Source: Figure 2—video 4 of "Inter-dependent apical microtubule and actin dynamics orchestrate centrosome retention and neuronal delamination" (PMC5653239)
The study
The authors use live-tissue and super-resolution imaging of the embryonic chick spinal cord to examine how microtubules and actin are organised at the apical end of neuroepithelial cells (the end-foot, at the ventricular surface), and what they do when newborn neurons detach from the neuroepithelium.

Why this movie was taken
It is part of the basic description of microtubule dynamics in the end-foot; no drug treatment is mentioned. Neural tubes were electroporated in ovo, then cultured ex vivo and viewed en face, looking onto the apical surface. EB3-GFP (green) marks the growing tips of polymerising microtubules, seen as moving spots ('comets'); F-tractin-mKate2 (red/orange) labels actin, including the sub-apical actin cable. The left panel appears to be the two-colour merge and the right panel the green channel alone. Each frame is a maximum intensity projection of deconvolved wide-field sections (typically 5–8, 0.5 µm apart), taken every 2.6 s; the printed clock runs from 0.0 to 52.0 s. No scale bar is visible in the two frames seen.

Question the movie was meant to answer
What paths do growing microtubule tips follow within the end-foot, and how do these relate to the actin?

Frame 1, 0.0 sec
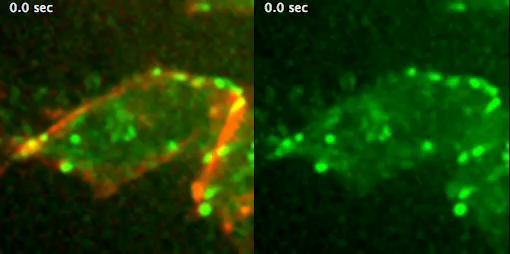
Neuroepithelial cells span the wall of the embryonic spinal cord, and each ends at the ventricle in a small end-foot. Adherens junctions link neighbouring end-feet, and a sub-apical actin cable lies along these junctions. Here the mosaically electroporated tissue is viewed from the ventricle, so one labelled end-foot stands out among dark, mostly unlabelled neighbours. F-tractin traces the actin around its angular outline. F-tractin is strongest along the border with another labelled cell, perhaps because both cells contribute actin there.

EB3 binds the growing plus ends of microtubules and leaves when growth stops, so each spot is probably a tip elongating now. Many tips already lie at the cell edge: a row follows one side and turns the corner beside the actin, and others gather at the opposite pointed end. Fewer sit in the interior, where a diffuse EB3 patch may mark the centrosome, a usual nucleation site, though no centrosomal marker confirms this.

Microtubules therefore seem to be polymerising close to the actin cable, but one projected frame cannot show direction or contact, since overlapping signals may lie at different depths. The movie will test whether tips run along the cable, strike it and stop, or cross the end-foot.

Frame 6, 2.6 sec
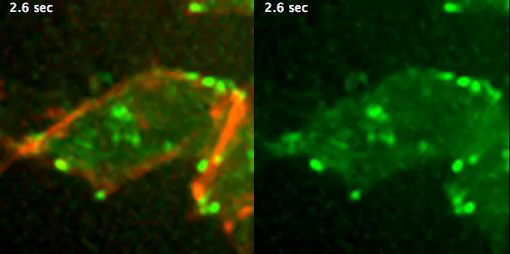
EB3 has redistributed within 2.6 s while the F-tractin outline barely changed, so microtubule tips are turning over inside a comparatively stable actin frame. Along the comet-rich edge, the spot furthest from the corner is no longer there and the remaining row lies nearer the corner, each spot by a similar step. This fits tips growing along the cable toward the corner, although with similar spots at this interval, loss and replacement could look alike.

On the shared border, two tips shifted in parallel along the F-tractin line, away from that corner and by about the same step as the row. Growth along actin edges therefore seems to happen on more than one border, although the projection cannot say which labelled cell owns these tips.

The bright comet just past the corner has vanished and the pointed end has dimmed, so growth there may have paused, ended in catastrophe or left the imaged depth. A new tip appears at the opposite, lower corner, while one on the nearby edge crept toward the pointed end.

The interior patch now contains a much brighter EB3 focus. New nucleation there is plausible, modestly supporting a centrosomal site, but a passing tip would look the same.

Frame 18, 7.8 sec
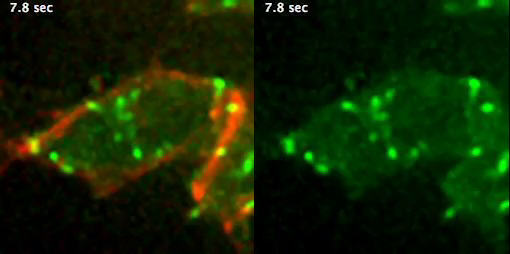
The end-foot now seems to combine two modes of microtubule growth: outward from the interior and along the actin-lined edge. Two elongated comets emerged from the interior EB3 patch in different directions. One probably continued to the nearest F-tractin edge, while the other advanced less and dimmed. A third tip below moved toward the opposite edge. Such divergence strengthens the case for an organising centre at the patch, probably the centrosome, over the passing-tip alternative.

The edge row bunched at the corner beside the shared border, supporting growth along the cable toward it. Much of that EB3 then went, leaving one spot at the edge with its tail pointing into the cell; since the tail trails the tip, this one more likely grew outward into the edge than turned down the border.

Along the shared border, one of the two moving tips advanced another similar step toward the border's lower end and then disappeared there, while new spots appeared higher up. This strengthens the case for growth along that border, though projection cannot assign tips to either cell.

Along the lower edge, a tip crept toward the pointed end with another behind it. EB3 brightened again at that end, so its earlier dimming was transient. The actin outline barely changed, consistent with a stable boundary for microtubule growth.

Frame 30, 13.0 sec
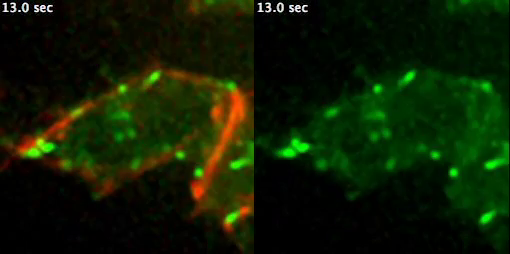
Microtubules are growing from the end-foot interior to its actin edge, and at least one seems to turn there and follow the cable. The tip that left the interior patch for the nearest edge moved along the F-tractin line toward the pointed end, with its steps shrinking as it dimmed. Two more tips from the patch reached this edge, one as an elongated comet approaching the apex of the outline. If that is the tip I described as dimming, it had not stopped. These two tips head opposite ways along the same edge. A fainter tip crossed toward the opposite edge.

At the pointed end, EB3 gathered into a bright cluster as the lower-edge tips moved in. At the opposite corner, tips crowded briefly, then mostly disappeared. On the shared border, a spot shifted one step toward the lower end, as earlier tips there did.

The interior patch persists with two nearly stationary foci, further supporting an organising centre, though tips growing along the viewing axis could look similar. The largely unchanged actin outline suggests a stable guide or barrier, but projection cannot prove contact.

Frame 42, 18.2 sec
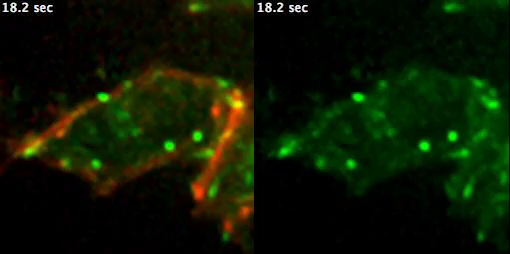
Microtubule growth to the cell edge is being renewed from inside the end-foot while earlier tips finish there. A bright tip appeared beside the interior EB3 patch and reached the nearest F-tractin edge, heading toward the pointed-end side. The persistent, dimmer patch again looks like an organising centre. The elongated comet at the apex advanced slightly, faded and vanished without visibly turning, and the pointed-end cluster merged and dimmed. Both fit growth stopping at the edge, or tips leaving the imaged depth.

Along the lower side, one comet kept a steady course to the shared border, its tail pointing back into the end-foot. It ran just outside the thin lower F-tractin line but within the cell's diffuse EB3 haze, so it probably grew at a different depth from that actin. Not every tip near the cell edge therefore follows the cable. Just inside its path, two faint spots became bright and round almost without moving; these may be tips growing along the apico-basal axis, seen end-on. Two lower-edge spots near the pointed end also hardly moved, suggesting pausing or growth in depth. EB3 reappeared at the corner by the shared border, while the actin outline changed little.

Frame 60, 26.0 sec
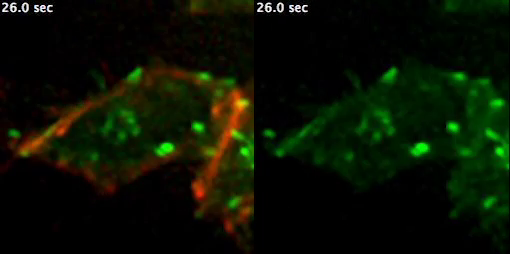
Microtubules grow along the actin-lined edge in both directions, while the interior keeps supplying tips. The bright tip on the nearest edge vanished; a later one appeared nearer the pointed end, then became a streak along the actin, consistent with growth toward that end. On the same edge, a new elongated comet lies near the apex with a sharp front toward the apex and its tail behind it, so this tip is probably growing the opposite way.

On the far side of the apex, spots lay successively further from the corner beside the shared border. That could be one tip growing toward the apex, but the last spot tapers on its apex side, as if its tail lay there, so a fresh tip heading for the corner fits at least as well.

A tip appeared between the interior EB3 patch and the stationary spot on the lower side, then closed on it. The patch itself broke into a ring-like cluster of foci, which fits several microtubules starting around the probable centrosome.

Other tips barely travelled: one inside the apex appeared, dimmed and vanished in place, and one near the pointed end brightened, then faded while drifting only slowly inward. Growth in depth or pausing could explain both. The comet heading for the shared border disappeared there, while the actin outline stayed largely unchanged.

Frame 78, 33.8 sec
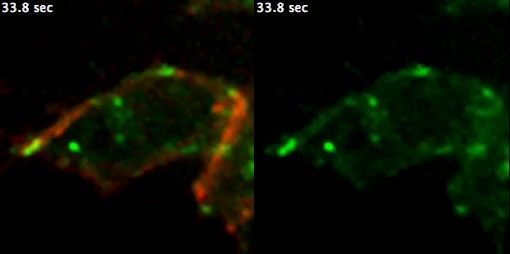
The clearest case so far of a microtubule growing along the actin edge is a tip on the nearest edge that advanced steadily to the apex. Its elongated EB3 comet stayed on the F-tractin line as that line curved, which is hard to explain by a chance crossing and suggests that the cell boundary steers growth, though the projection cannot show contact. On the far side of the apex, a comet grew with its tail behind it into the corner by the shared border, then dimmed, so this stretch of edge carries tips toward the corner.

The bright lower-side pair separated into a streak moving toward the shared border and fading, and a spot that soon vanished. The streak continues the course and pace of the tip that had closed on the stationary spot, so that tip probably passed it and grew on. A paused tip that resumed growth in the plane is the alternative.

The ring of foci broke up, and a bright tip from there grew toward the nearest edge, again consistent with an organising centre. EB3 also built up at the pointed end, where the earlier edge streak probably delivered tips; nearby, a bright tip appeared abruptly, perhaps from another depth.

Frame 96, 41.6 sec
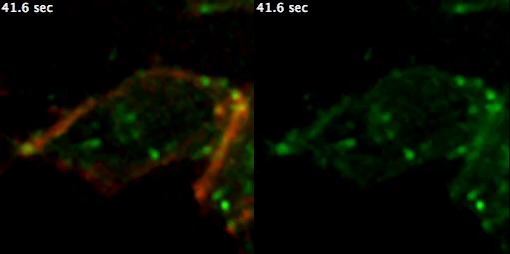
A microtubule tip can stay with the actin edge through a marked bend. The comet that had reached the apex kept growing around it and followed the F-tractin line more than halfway to the corner by the shared border. It dimmed on the way, though bleaching of the whole EB3 signal accounts for part of that. Because this track spans several frames, it strengthens the case for steering by the cell boundary, although direct guidance by the cable remains unproven.

At that corner, EB3 flared almost in place and dimmed within 2.6 s, perhaps as tips converged or turned in depth; both labelled cells could contribute.

Not all growth is outward. The bright tip near the pointed end first hardly moved, then became an elongated comet displaced toward the interior with its brighter end leading, suggesting inward growth.

The tip that had headed from the interior patch toward the nearest edge disappeared. A bright focus then flashed at the patch and faded without a traceable path, so it could be brief nucleation or a tip passing in depth. The pointed-end EB3 weakened, but one focus held its place there, so a paused tip or growth in depth is likely at that vertex. The actin outline held.

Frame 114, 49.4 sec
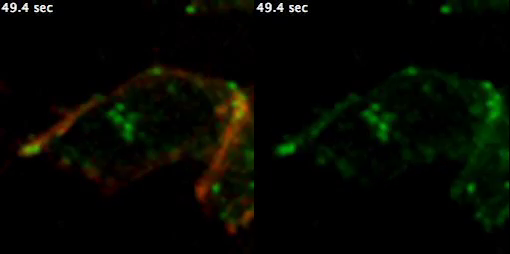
Microtubules grow inward and outward within the end-foot while the edge keeps carrying tips. The inward comet from near the pointed end continued, its tail trailing behind it, and came close to the interior EB3 patch, strengthening the case for inward growth. The patch then formed a branched cluster of foci. New nucleation at a probable centrosome fits, but so do arriving tips like this one, so convergence alone does not prove an organising centre.

On the far side of the apex, a comet stretched along the F-tractin line into the corner by the shared border, extending the path of edge-following growth. Further along that border, a bright comet with its tail pointing into the end-foot reached the actin and shifted up the border toward the same corner over the next 2.6 s. By 49.4 s it was no longer distinct, and EB3 foci filled the border between there and the corner. The tip may have turned and followed the actin, but growth ending there while other tips appeared would look the same.

At the pointed end, one EB3 focus stayed in place while a neighbouring edge spot disappeared, so tips seem to pause at this vertex or grow in depth there. The actin outline remained stable.

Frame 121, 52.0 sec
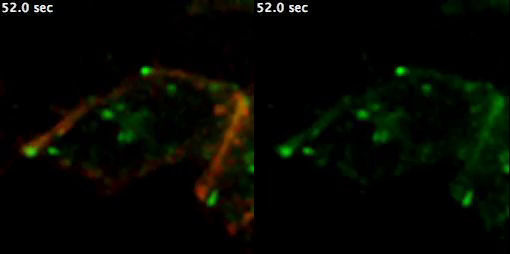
Microtubules are still growing along the actin edge in both directions while the interior renews its tips. The tip at the apex brightened and shifted along the F-tractin line toward the pointed end, opposite to the comet that earlier rounded this bend. Inside the labelled neighbour, one spot probably became the elongated comet lying parallel to the shared border, so edge-following growth may not be peculiar to one cell.

The EB3 foci crowded at the corner vanished together, leaving a faint line along the border. Growth probably ended there, though the tips may have left the imaged depth. The branched interior cluster broke into separate foci around a diffuse haze, as expected if tips radiate from a centrosome, but one step cannot give their directions. A new tip sits just inside the pointed end.

Over 52 s, tips grew outward, inward and along a stable actin outline. Boundary guidance is well supported; direct contact with the cable remains untested.

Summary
The end-foot of this neuroepithelial cell keeps a steady actin boundary while its microtubules turn over within seconds. F-tractin outlined nearly the same angular shape from 0.0 to 52.0 s, strongest along the border with a labelled neighbour. EB3, which marks growing microtubule tips, was redistributed at almost every step; its overall signal fell about sevenfold, probably by bleaching, so slow brightness changes say little. At 0.0 s a row of tips lined the actin edge and by 2.6 s had shifted toward that border, while two tips ran along the border itself. By 7.8 s elongated comets had left an interior EB3 patch, probably the centrosome; one reached the nearest edge and by 13.0 s had turned along it toward the pointed end. The patch persisted, forming a ring-like cluster at 26.0 s and separate foci at 52.0 s. A comet grew along the edge to the apex by 33.8 s and past its bend by 41.6 s. Another grew inward from near the pointed end from about 39.0 s. Many tips vanished at edges and corners, probably because growth stopped, although some may have left the imaged depth.

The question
The movie answers this partly. Growing tips follow at least three paths: from the interior patch to the edge (7.8, 13.0 and 18.2 s), along the actin outline (0.0 to 5.2 s on the shared border, 7.8 to 13.0 s, then 26.0 to 46.8 s), and inward from near the pointed end (39.0 to 46.8 s). Edge growth runs in both directions, best shown by the comet rounding the apex and the earlier tip that turned toward the pointed end; the shift at 52.0 s is only one step. Following a bend argues for guidance by the cell boundary. In a companion movie with a centrosomal marker (PACT), tips repeatedly move outward from the centrosome, which supports that identity for the patch here. In fibroblasts, actin-bound GAS2-like proteins can guide EB3-marked tips along stress fibres (PMC4058111), so guidance by actin is plausible. The projection cannot show contact, and one comet on the lower side (13.0 to 18.2 s) ran outside the thin F-tractin line, probably at another depth. The 2.6 s interval leaves some tracks ambiguous. The movie shows mainly one cell and no actin perturbation, so a role for actin is untested.

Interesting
1. Tips gathered at the pointed end and at the corner by the shared border. The corner emptied and refilled, whereas a focus held its place at the pointed end from 18.2 s to the end. Vertices may capture plus ends, converging edges may funnel tips there, or microtubules may grow in depth along the vertex. I am fairly sure of the gathering and unsure of the cause. Tracking tips in 3D with a junction marker, then disrupting vertex proteins, would test this.

2. Edge growth in both directions, plus an inward comet, suggests microtubules of mixed polarity. Some may start at the edge, since other epithelia tether CAMSAP3-capped minus ends to junctions (PMC10184829), or tips from the centrosome may turn there, as one seemed to do by 13.0 s. I am fairly sure of the directions but not most origins. Laser-severing near the edge, or imaging EB3 with centrosome and CAMSAP markers, could separate these.

3. Several tips stayed nearly in place for many seconds on the lower side while others passed at a steady pace. The stationary ones may be paused or growing along the apico-basal axis. I am unsure; faster volumetric imaging would distinguish these.

